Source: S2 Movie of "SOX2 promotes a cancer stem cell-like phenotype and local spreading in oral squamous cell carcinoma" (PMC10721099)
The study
The authors measure cancer stem cell marker genes in tumour core, close margin and distant margin tissue from patients with oral squamous cell carcinoma, then transiently knock down the transcription factor SOX2 with siRNA in two human tongue carcinoma cell lines, CAL27 and SCC15, and test migration, sphere formation and response to cisplatin.

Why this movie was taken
It is the siSOX2 CAL27 recording of the wound healing assay; a separate movie shows CAL27 given negative control siRNA. A cell monolayer in a 6-well plate was scratched by hand with a pipette tip and filmed by time-lapse on a Leica THUNDER DMi8 system. Single greyscale panel; no fluorescent marker is described. 10x magnification, scale bar 100 µm. The caption gives 72 h (the methods list images at 0, 24 and 48 h); there are 136 frames, so about 32 min apart if evenly spaced. No clock is visible in the first and last frames.

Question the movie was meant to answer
How do CAL27 cells treated with SOX2 siRNA behave at a scratch wound over time, and how does the gap area change?

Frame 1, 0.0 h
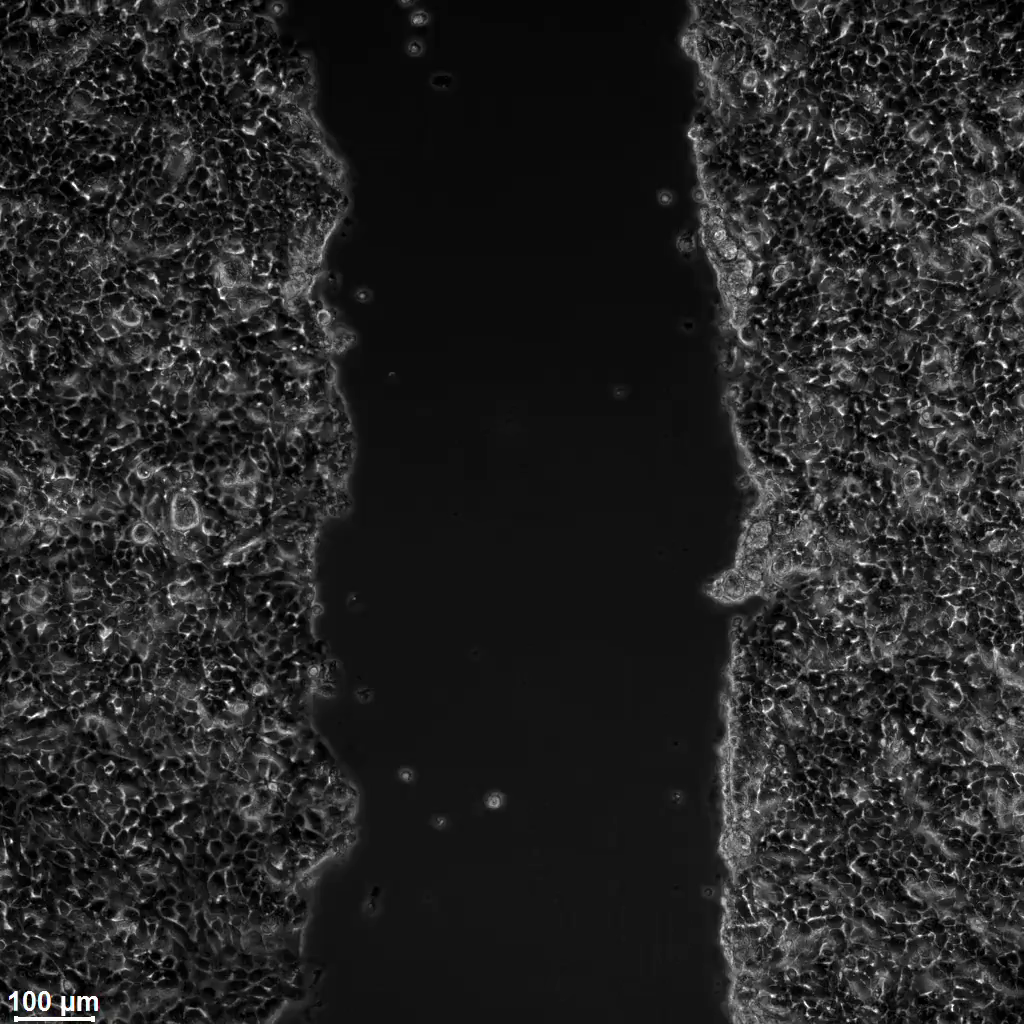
CAL27 cells are tongue squamous carcinoma cells that keep an epithelial habit: they grow as a sheet, held together by cell-cell junctions and anchored to the plate by integrin adhesions. Scraping a strip away gives the cells at the cut a free edge. In other epithelia, such cells push out Rac- and actin-driven lamellipodia, grip the substrate and pull the rows behind them, while division adds cells. SOX2 is a transcription factor tied to stem-like states; in head and neck carcinoma cells its overexpression speeds migration, although SOX2 was lower in nodal metastases (PMC5354881), so its role is not simple. This movie asks how the sheet closes a gap after SOX2 siRNA. The knockdown is transient, so it may weaken over 72 h, and its effect can be judged only against the control movie.

At the start, the sheet is freshly wounded and has not yet visibly responded. Tightly packed, small polygonal cells fill both sides, outlined by phase contrast, and the gap averages about 470 µm, mostly 420-510 µm wide. The margins look torn rather than advancing: one has a thick, bright rim and a protruding flap, probably cells peeled and piled up by the tip, and I see no clear broad lamellipodia. The few round bodies in the gap are probably dislodged cells or debris, so closure will have to come mainly from the two margins.

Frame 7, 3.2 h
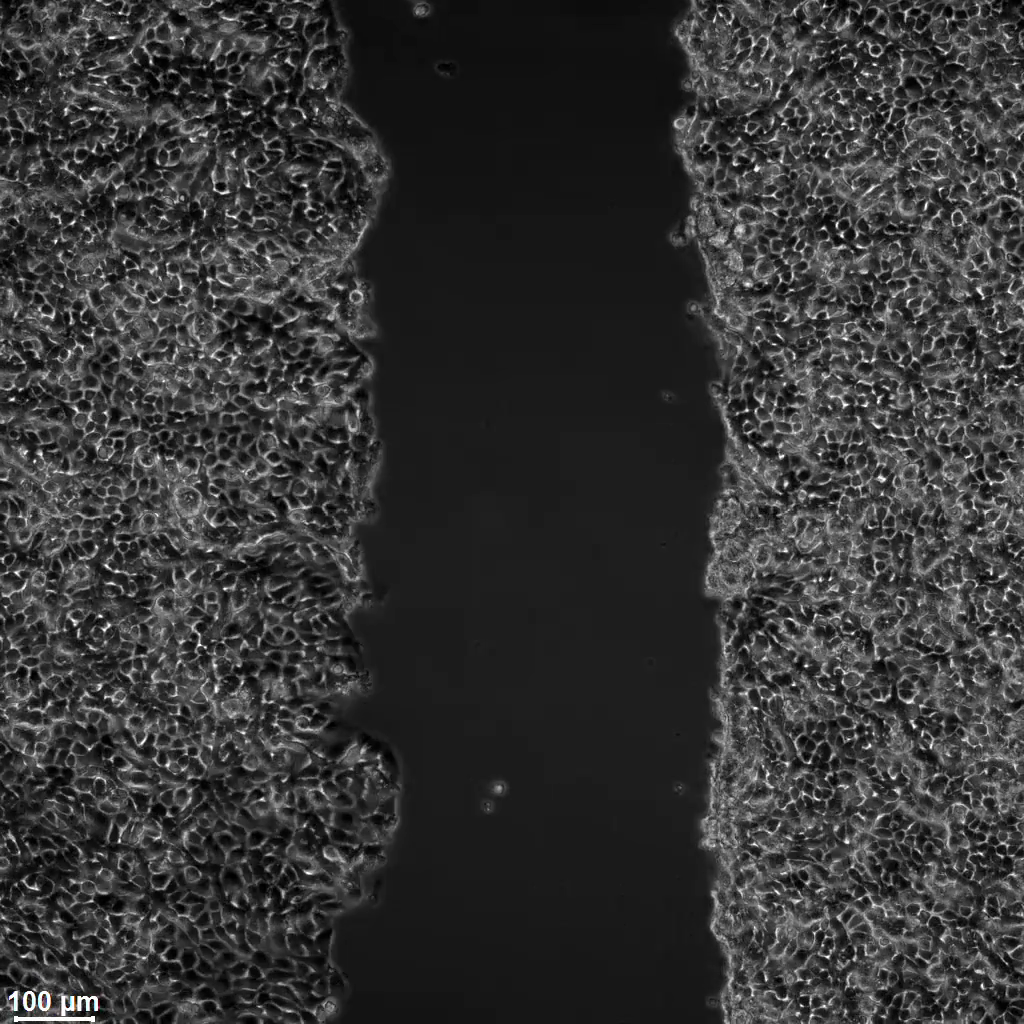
The sheet has begun to close the wound without an obvious long pause. The gap narrows by about 60 µm, to an average near 410 µm, and most of this comes from one side. That margin moves about 40-50 µm, while the thick-rimmed margin opposite gains only 10-20 µm. Small stationary bodies in the gap barely shift sideways, so this is real advance.

The cells move as a cohesive front, with rounded bulges and no escape of single cells, so their junctions are probably holding. On the faster side, cells about 40 µm behind the starting edge shift some 34 µm, those 80 µm behind about 20 µm, and those 150 µm or more behind only about 7 µm. The outer rows are thus stretching into free space rather than the whole sheet sliding, which fits crowded cells relaxing and spreading, probably with crawling too; three hours is too short for division to explain much. In the lower bulge, cells near the edge look larger and its advance slows after about 2 h. On the slower side, the torn flap is drawn into the margin, and heaped cells probably have to re-spread first. This asymmetry therefore probably reflects scratch damage, since both sides received siRNA.

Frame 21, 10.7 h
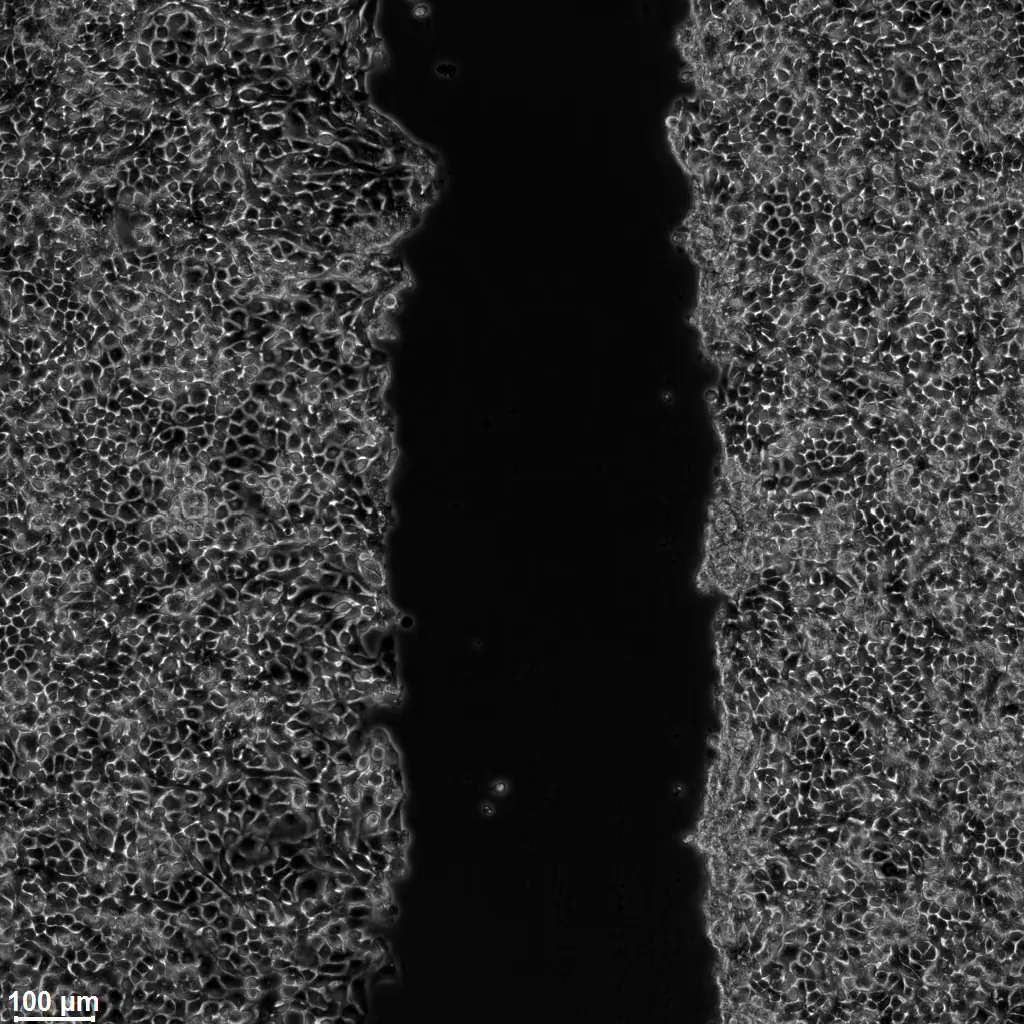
The sheet keeps closing the wound but more slowly: the gap now averages about 360 µm, having lost roughly 6 µm per hour on average against about 18 before, and only 4-5 µm per hour since about 7 h. That fits a quick first release of crowded cells giving way to slower crawling, though the frames cannot say how much of the slowing is due to SOX2 loss. Deeper rows are now recruited: cells that sat about 150 µm behind the first edge move some 13 µm.

Advance on the faster margin is uneven. The upper bulge sharpens into a finger, gaining about 60 µm, with elongated cells behind it converging on its tip, so those cells are probably under tension through their junctions; in other epithelial sheets, followers pull on a future leader before it protrudes (PMC6110746). Far behind the finger a narrow cell-poor patch opens in the sheet from about 7 h, perhaps another sign of tension. The lower bulge nearly stalls (about 10 µm), and cells along its smooth rim lie parallel to the edge, perhaps held by an actin cable. Neighbouring recesses catch up by 40-65 µm, and just above the bulge edge cells spread from either side of a notch and nearly wall off a small bare pocket.

The thick-rimmed margin gains at most 10-15 µm and stays heaped, so delayed re-spreading remains plausible.

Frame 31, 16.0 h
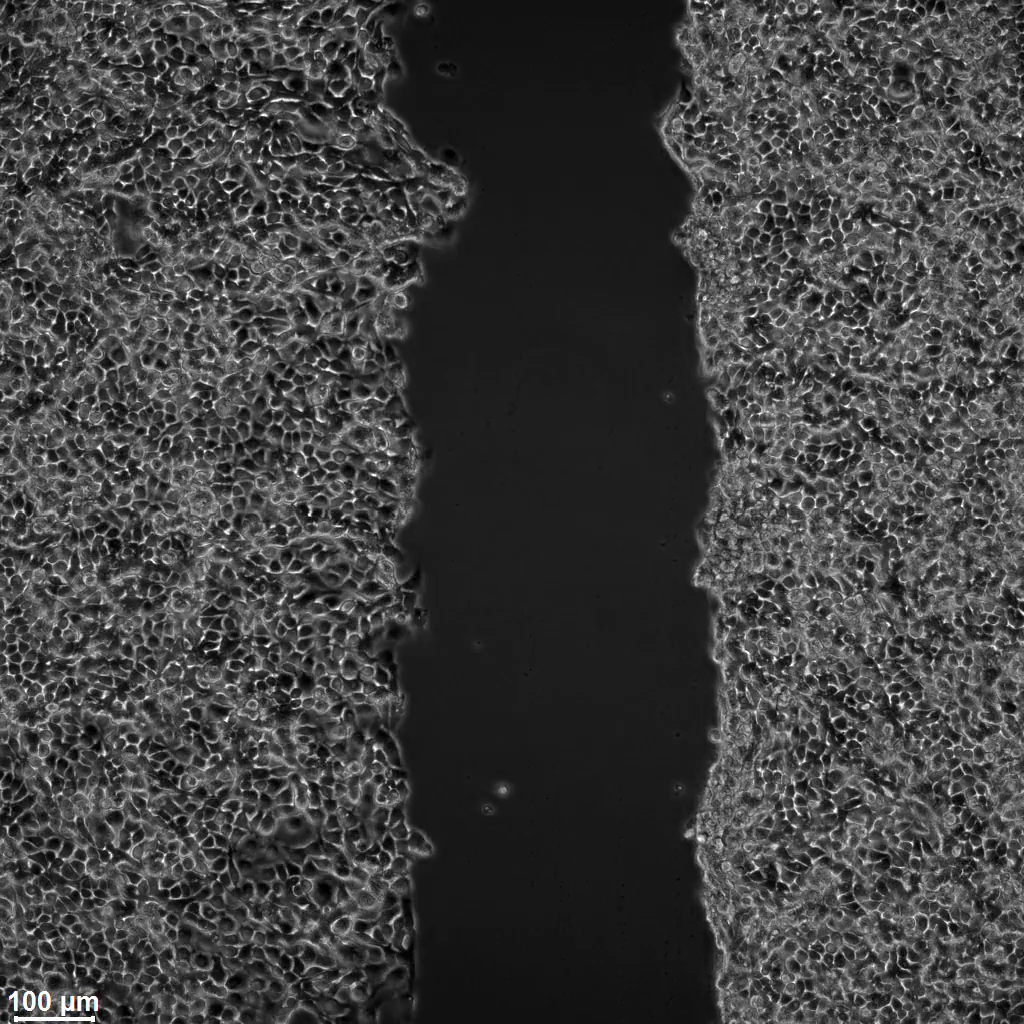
The sheet keeps closing the wound by slow, collective crawling. The gap now averages about 340 µm (mostly 260-380 µm), still shrinking at 4-5 µm per hour, so the earlier deceleration has levelled off. A steady rate without further slowing fits sustained traction at the edge, with division behind it possibly contributing.

The finger gains about 35 µm, more than the edge beside it (about 10-15 µm) and slightly more than the mid-margin (up to about 30 µm). Its tip broadens and its trailing cells stay elongated and connected, so leaders and followers probably remain mechanically coupled through junctions. A dark, flat spur appears at the tip by 16 h, directed along the gap rather than across it. The cell-poor patch behind the finger widens slowly. The small bare pocket walled off earlier is covered by spreading cells as the front moves past it. The lower bulge still barely moves along most of its rim, but a small group of cells pushes out about 25-30 µm from it, evident by about 14 h. If an actin cable restrains that rim, it does not do so everywhere.

The heaped margin gains little except at one upper bulge (about 15 µm). Sixteen hours of delay makes slow re-spreading alone less convincing; weak local traction or persistent scratch damage is possible.

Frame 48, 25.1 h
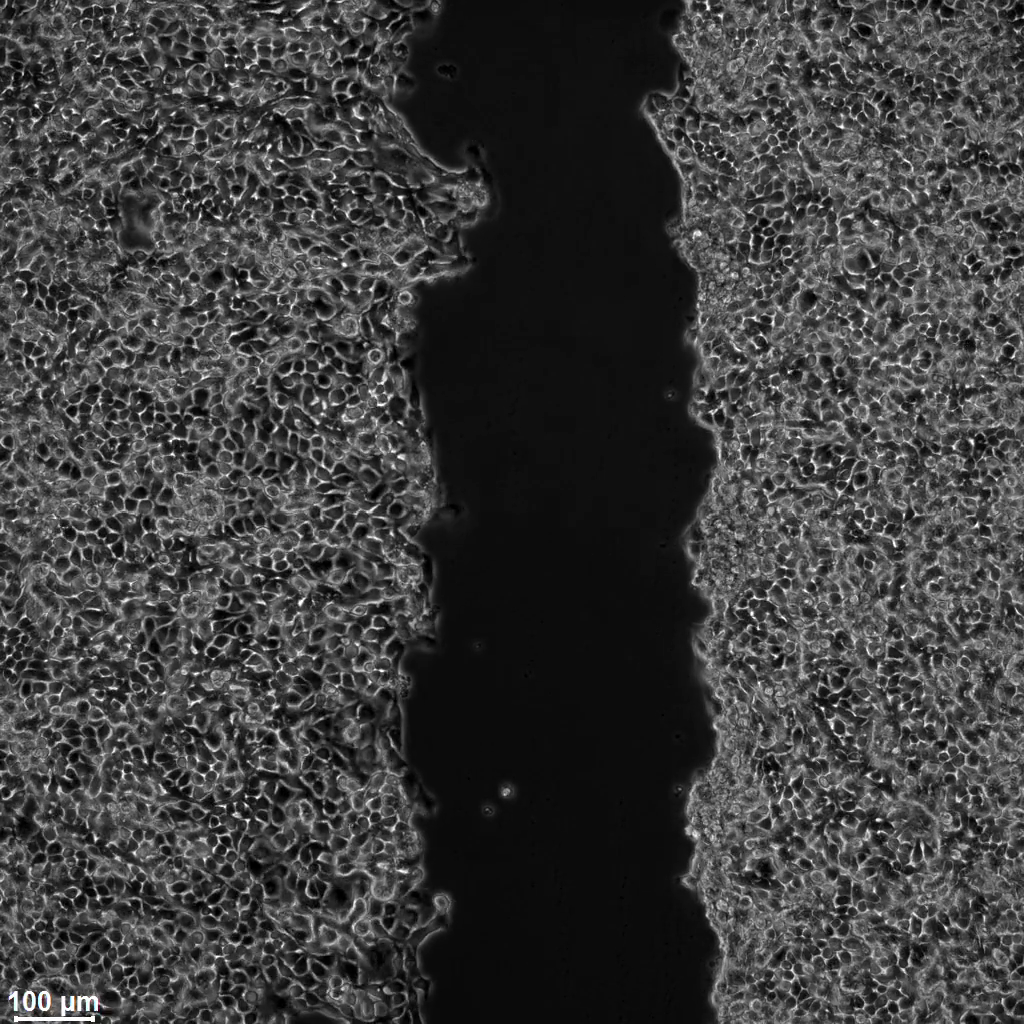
The sheet is still closing the wound collectively but slowing again: the gap now averages about 310 µm (mostly 230-370 µm), shrinking by roughly 3 µm per hour. The sheet stays closely packed behind both edges and some rounded cells near the lower edge resolve into pairs at about 24 h, so cells are dividing and a shortage of them is an unlikely limit. Weak traction at the front or slow rearrangement within the sheet is more plausible; the control is needed to link either to SOX2.

The finger's tip gains only about 30 µm, while the flank beside it advances 60-70 µm and forms a blunt, shelf-like front. Neighbours are probably being recruited through their junctions. The spur at the tip persists and points along the gap into the recess, so part of the leader's protrusion is already spent parallel to the wound. Along the middle of this margin, one edge cell or small group extends a thin process from about 20-22 h, perhaps becoming a leader, without detaching. Behind the finger, the cell-poor patch in the sheet is still enlarging, as expected if following cells are drawn apart faster than they refill.

The heaped margin now advances about 10-20 µm in several rounded bulges, so its cells can move as a front, though slowly. The small outgrowth from the opposite lower rim no longer stands out, so it did not become a lasting finger.

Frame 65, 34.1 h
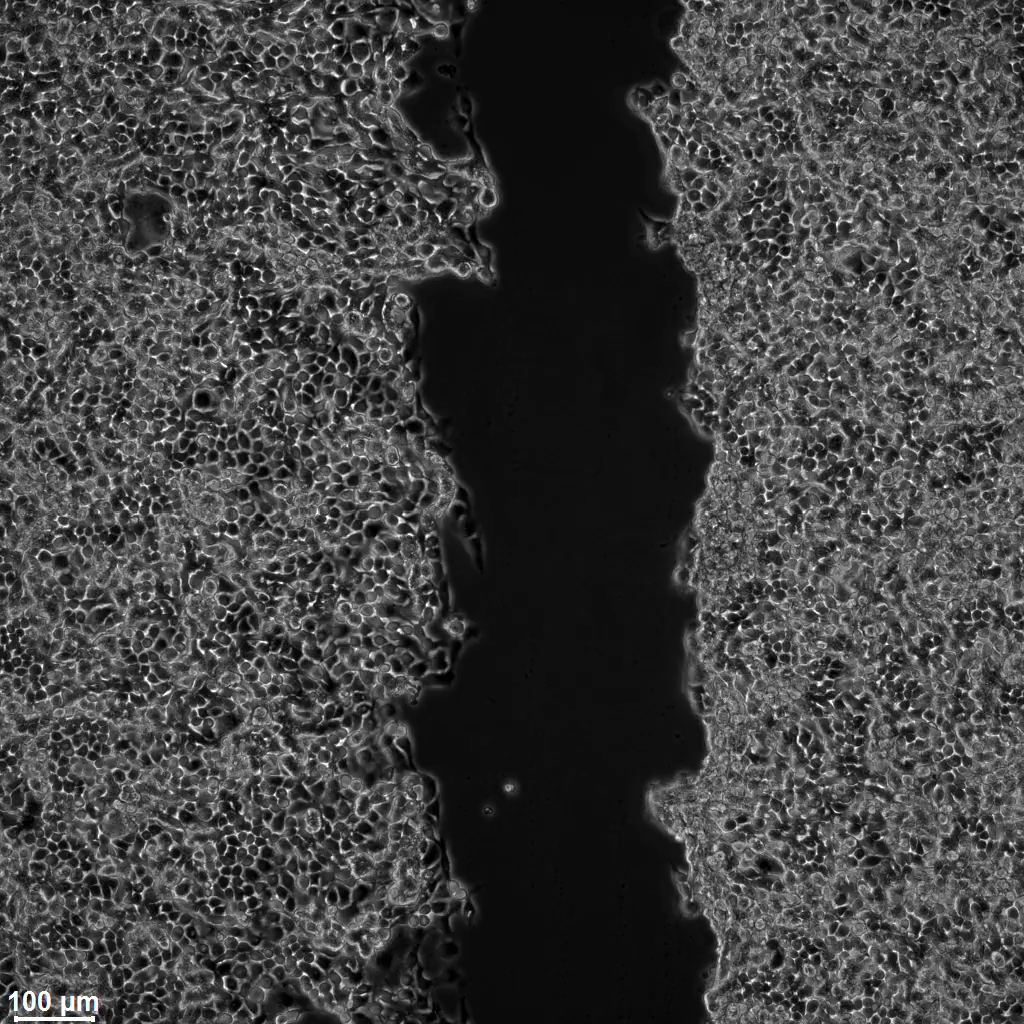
The sheet keeps closing the wound, now through local protrusions and divisions at the front. The gap averages roughly 270 µm, against about 310 µm at 25 h, a loss of 4-5 µm per hour, so the slowdown has eased.

The original finger's tip barely moves across the gap, but the spur at its corner lengthens along it. The cell at the spur's end rounds up near 31.5 h, becomes a doublet by 32 h and respreads as two cells by 34 h, so division helps to build the strand. A spike grows toward it from the front above; the two have not yet met. The mid-margin leader does the same: it rounds near 30.4 h, divides, and becomes a row of elongated edge cells 40-50 µm ahead of the margin. One cell does travel alone. It enters the field within the gap at about 27 h with a thin trailing process, moves some 85 µm along the wound in about 4 h, and joins the lower front by about 34 h. About 20 µm per hour shows that siSOX2 cells can move fast singly, so the slow sheet is not simply a sum of immotile cells. Two recesses hardly advance.

The heaped margin finally makes distinct outgrowths: a broad lower one gains about 55 µm and a narrow upper one, appearing near 31 h, about 40 µm. This argues against lasting damage along that whole edge; fading knockdown is possible but untested here.

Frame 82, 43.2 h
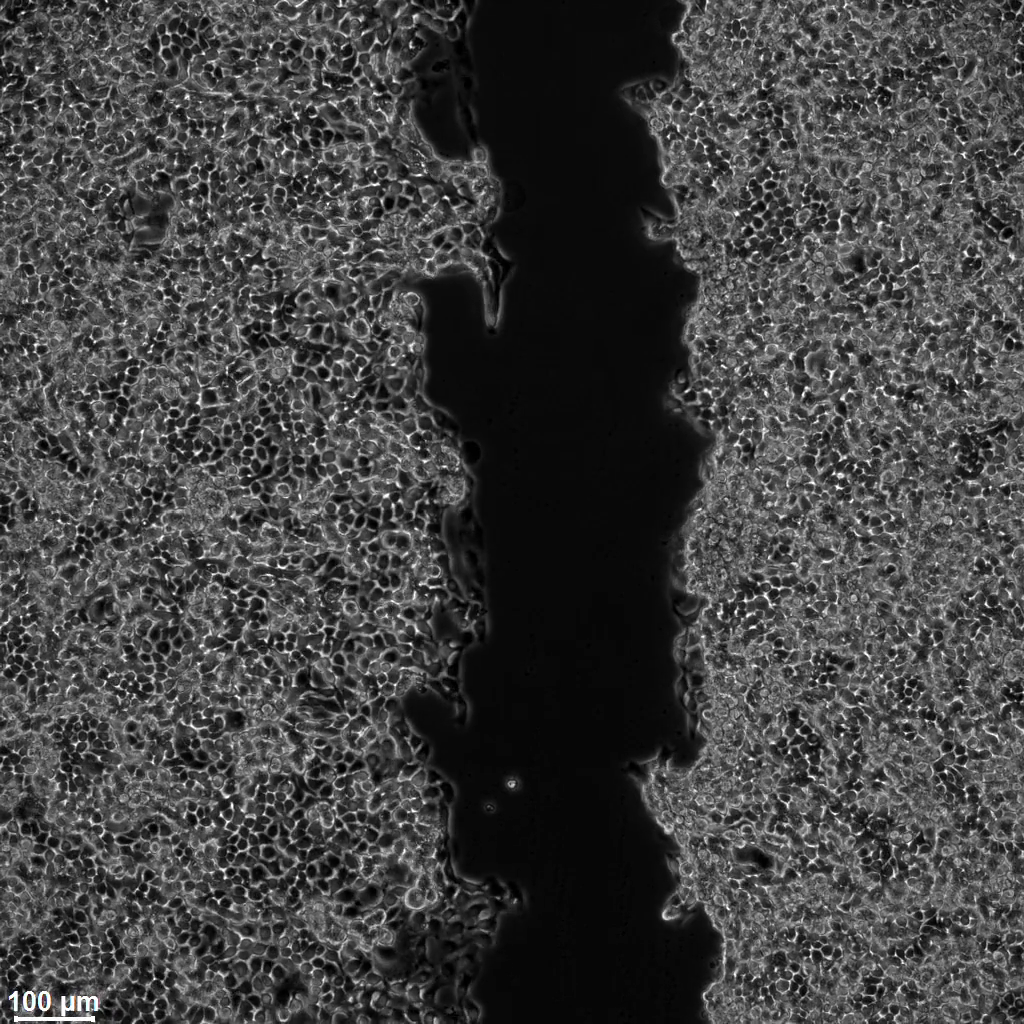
The sheet is closing the wound more slowly and still unevenly. The gap now averages roughly 245 µm, a loss of about 3 µm per hour, so the easing at 34 h did not last. Cells behind the margins remain tightly packed, arguing against a shortage of cells and for weak forward traction or little reorganisation into the gap.

Edge cells spend much of their extension along the wound rather than across it. The finger's strand meets the spike from the front above at about 37 h, closing off the upper pocket. The mid-margin leaders join the front below at about the same time, bridging their recess. From about 38 h, a slender process grows some 60-70 µm from the finger's lower corner parallel to the gap. The upper pocket persists behind its strand but looks faintly textured, favouring thin spread cells there. Bridging thus probably advances the outline before the space behind fills. Deep in the sheet behind the finger, cells now push into the cell-poor patch, which had grown to about 55 by 70 µm by 34 h; it shrinks as the finger stops advancing, consistent with reduced pull.

Forward advance is local: a lower cluster moves about 50-60 µm, with cells filling in behind it, while the heaped margin's lower outgrowth extends about 25 µm at its tip. These cells keep contact with the sheet, so SOX2 siRNA has not abolished protrusion; whether it weakens it needs the control.

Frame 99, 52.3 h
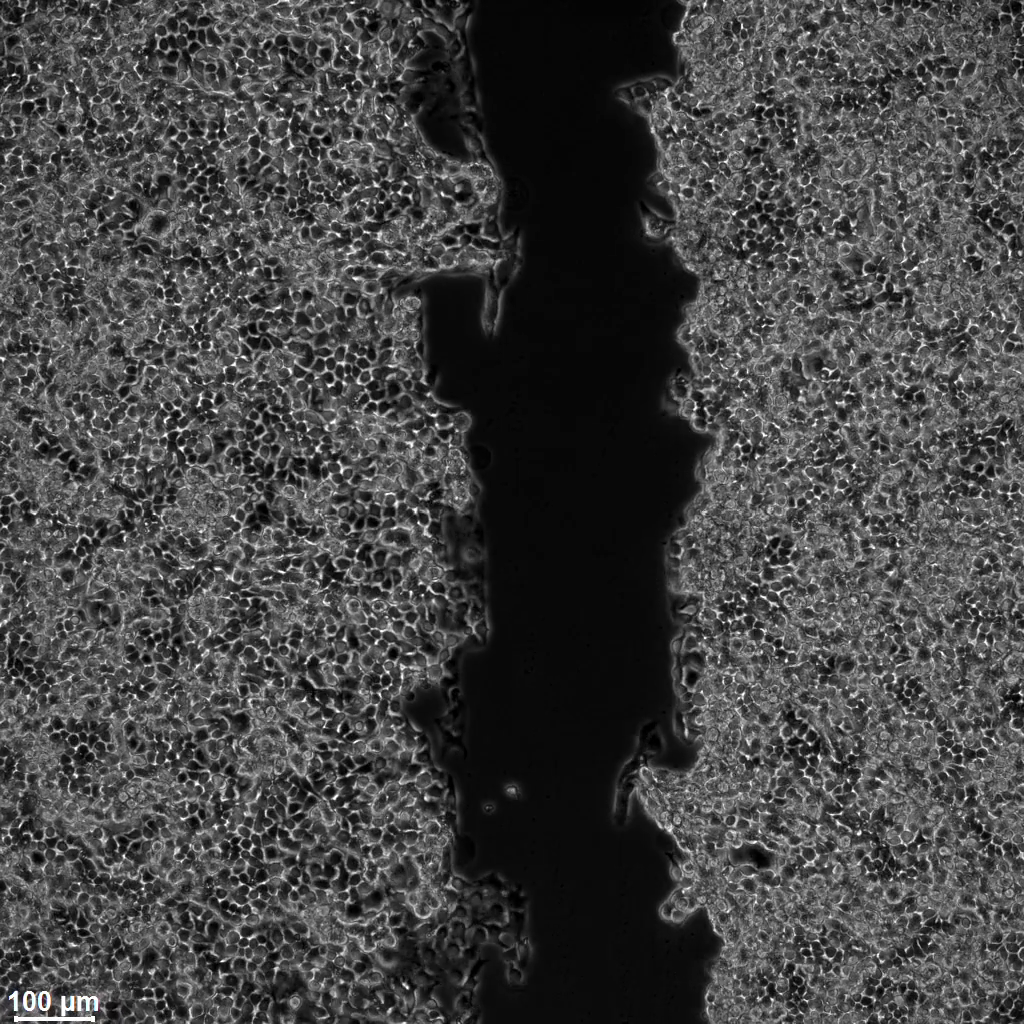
The sheet is now barely closing the wound across most of its length: the gap averages roughly 230 µm, a loss of only about 2 µm per hour. Cells stay tightly packed, so forward movement rather than cell supply still seems limiting.

Protrusion continues but is poorly converted into advance. The finger's slender process lengthens, shortens and ends where it began, suggesting weak anchorage. At the heaped margin, cells at the tip of the lower outgrowth elongate both ways along the gap, the lower arm reaching about 60-75 µm, while the tip itself gains only 10-15 µm. The edge beside the finger becomes straighter, with aligned cells, probably under tension; its recess hardly moves.

Progress is mostly consolidation. The mid-margin pocket and part of the upper one fill with distinct cells, and the cell-poor patch behind the finger is nearly filled by about 51 h, supporting bridging or opening first and filling later, by spreading, crawling or division. The opposite lower cluster extends mainly along the wound as a compact, cell-filled lobe. Any fading of the knockdown has not visibly restored fast closure.

